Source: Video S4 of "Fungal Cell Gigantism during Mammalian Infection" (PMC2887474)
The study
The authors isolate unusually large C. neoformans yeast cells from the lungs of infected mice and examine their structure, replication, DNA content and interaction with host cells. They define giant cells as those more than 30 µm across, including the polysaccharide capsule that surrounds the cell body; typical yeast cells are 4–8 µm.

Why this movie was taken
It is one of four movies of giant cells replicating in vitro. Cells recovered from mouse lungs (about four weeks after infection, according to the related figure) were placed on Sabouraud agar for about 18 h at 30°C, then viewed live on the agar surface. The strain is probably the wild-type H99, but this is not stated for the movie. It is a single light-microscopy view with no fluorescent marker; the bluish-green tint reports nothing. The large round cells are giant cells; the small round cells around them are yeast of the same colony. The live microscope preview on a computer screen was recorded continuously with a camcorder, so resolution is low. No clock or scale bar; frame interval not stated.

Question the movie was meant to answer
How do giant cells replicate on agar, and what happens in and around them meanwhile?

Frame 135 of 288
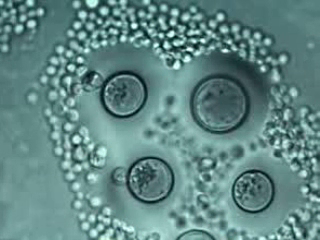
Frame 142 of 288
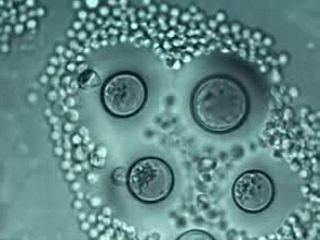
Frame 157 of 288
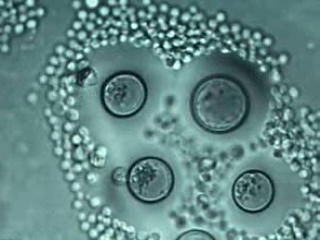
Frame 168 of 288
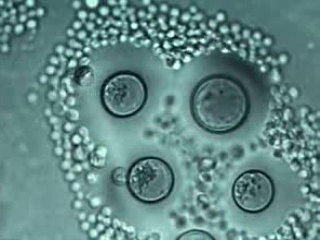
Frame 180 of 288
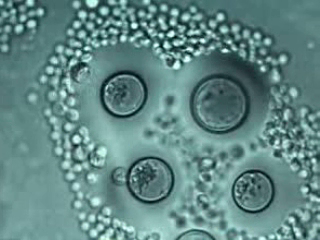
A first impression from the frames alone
The released daughter moves out in two bursts and stops at the capsule's edge. Seen: the daughter slides off the wall around frames 135-142, slows by about 157, speeds up again through about 180, then is nearly at rest by about 197 with no recoil. The yeast directly ahead are displaced, those further out less, and the border elsewhere holds. Known: this yeast has no motility, and its capsule is a hydrated polysaccharide gel. Inference: a single relaxing push should only slow down, so the second burst needs another event. Packed yeast giving way, a lubricated slip, or arrival in looser outer gel could each supply it. If the gel stores strain while the bud grows, the capsule may expel daughters instead of only hindering them.

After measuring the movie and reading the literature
Ejected yeast daughter stalls, then slips between neighbours
In one filmed event, a daughter cell pushed off a giant fungal cell moves out, slows against the packed yeast in front of it, then turns and speeds up again just after two neighbours start to part, and stops wedged between them.

The cause of this motion is untested: no movie here has beads, labelled capsule or capsule-free giant cells, and the two-burst motion was seen in 1 of 4 filmed ejections. What follows describes that one event.

A giant Cryptococcus cell sheds a daughter into a crowded ring of yeast. The first reader saw her move, slow, speed up and stop, and that is correct. Her body peaks at 0.44-0.53 px/frame at frames 137-138, falls to about 0.13 at frame 152, reaches 0.39-0.48 at 175-179 and is nearly still after 195. The leading edge, measured separately, also stalls at 144-156 and restarts. The rear edge gives a faster second peak (0.72), but it follows an internal line in a cell that changes shape, so I do not claim that the second burst is the stronger. She never stops completely in between.

Uneven playback does not explain it. It would slow daughter and neighbours alike, yet their step ratio drops in the lull for all five upper yeast points (from 1.8-4.9 to 0.8-1.7) and ends at 6-10. The mother stays put.

The neighbours add detail. The daughter turns from 11 degrees to 34-41 degrees above horizontal. The yeasts flanking her final place part from 13 to 22 px, and an outer yeast in line with the push goes out, comes half-way back while she accelerates, and is pushed out again. In all six pairings tested, widening starts at 155-157, shortly before her body speeds up at 160-161, and peaks 11-14 frames earlier. These pairings share points and one event. A round cell wedging into a gap would give the same order, so packed yeast giving way is the best account, not a proven cause.

S1-S3 show one jump of 1-4 frames and then slowing creep. In S3, the same field later, the lower-left mother sheds her bud across open space in about one frame. This is a useful contrast, but a brief stall within the jump would be missed, and why S4 is so much slower per frame is unknown.

The paper says buds in S4 displace surrounding cells; its Figure 5 plots S1-S3 only. Later papers discuss a protruding force in budding and capsule elasticity, without such traces in the passages read. What is left as new is the time course of one event. Stored strain in the capsule remains possible: she seems to be off the wall when she speeds up, but her faint rear stays near it until about frame 150, so even continued drive is only inferred.

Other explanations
1. Uneven playback: under 5%. No identical frames and no blending signature in S4. A common time-warp cannot change daughter/neighbour step ratios, which over five upper yeast points go 1.8-4.9 (130-144), 0.8-1.7 (146-158), 1.5-2.0 (160-172) and 6-10 (172-186), nor make one yeast reverse. True timing is still unknown.
2. Stage drift or focus jump: under 3%; the mother moves less than 0.3 px and a far yeast is steady.
3. Rotation or reshaping of the daughter: real contributor, about 10% as the main cause. It inflates the rear-edge second peak, but body tracks and leading edge also stall and restart.
4. Entry into looser outer capsule: about 15%. The outer capsule is described as less dense (PMC4478440). It does not predict the turn or the backward-moving yeast. S1-S3 show no later re-acceleration, but their fast jumps could hide one.
5. Lubricated slip or a preformed capsule tunnel: about 10%. Tunnels are the source authors' idea for fast exit; does not explain the neighbours' timing.
6. A second push from the mother: about 5%; her outline and centre are steady, but final loss of contact is not sharply seen.

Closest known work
Nearest: PMC2887474 (source, opened). Same movie; reports forceful ejection that moves neighbours. Left as new: the time course in one event (stall, turn, restart, neighbours parting, brief rebound).
PMC7957021 (opened): proposes a mechanical protruding force in budding, 'similar to what happens during the launch of a projectile or rocket', and cites Cordero 2013 for the daughter pushing the mother's capsule aside. No velocity trace or crowd effect in the passages read.
PMC4478440 (opened): review of capsule elasticity; larger capsules more deformable, antibody traps daughters. No ejection kinetics in the passages read.
PMC3529781 (Cordero 2013): tried, not available; known only through the two above.
PMC6861274 (abstract opening only): intermittent flow in grains, same general mechanics, not cells.

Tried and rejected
Repeated or blended frames as the cause of the lull: rejected. Stage drift: rejected. Rear edge as sole measure: rejected, because it is an internal contrast line and changes shape. First kymographs used a wrong mother centre, replaced in a check. Second burst in S1-S3: not found, with limited time resolution. Saying that the step ratio fell below one for all upper yeasts: withdrawn, true for 3 of 5 points. Saying that the colony clearly moved first: withdrawn, lead consistent but causally ambiguous. Speed in micrometres per second: not possible. Literature on gel-driven expulsion of daughters: no close match. Bead, capsule-digested, acapsular and no-colony tests: cannot be run on these files.

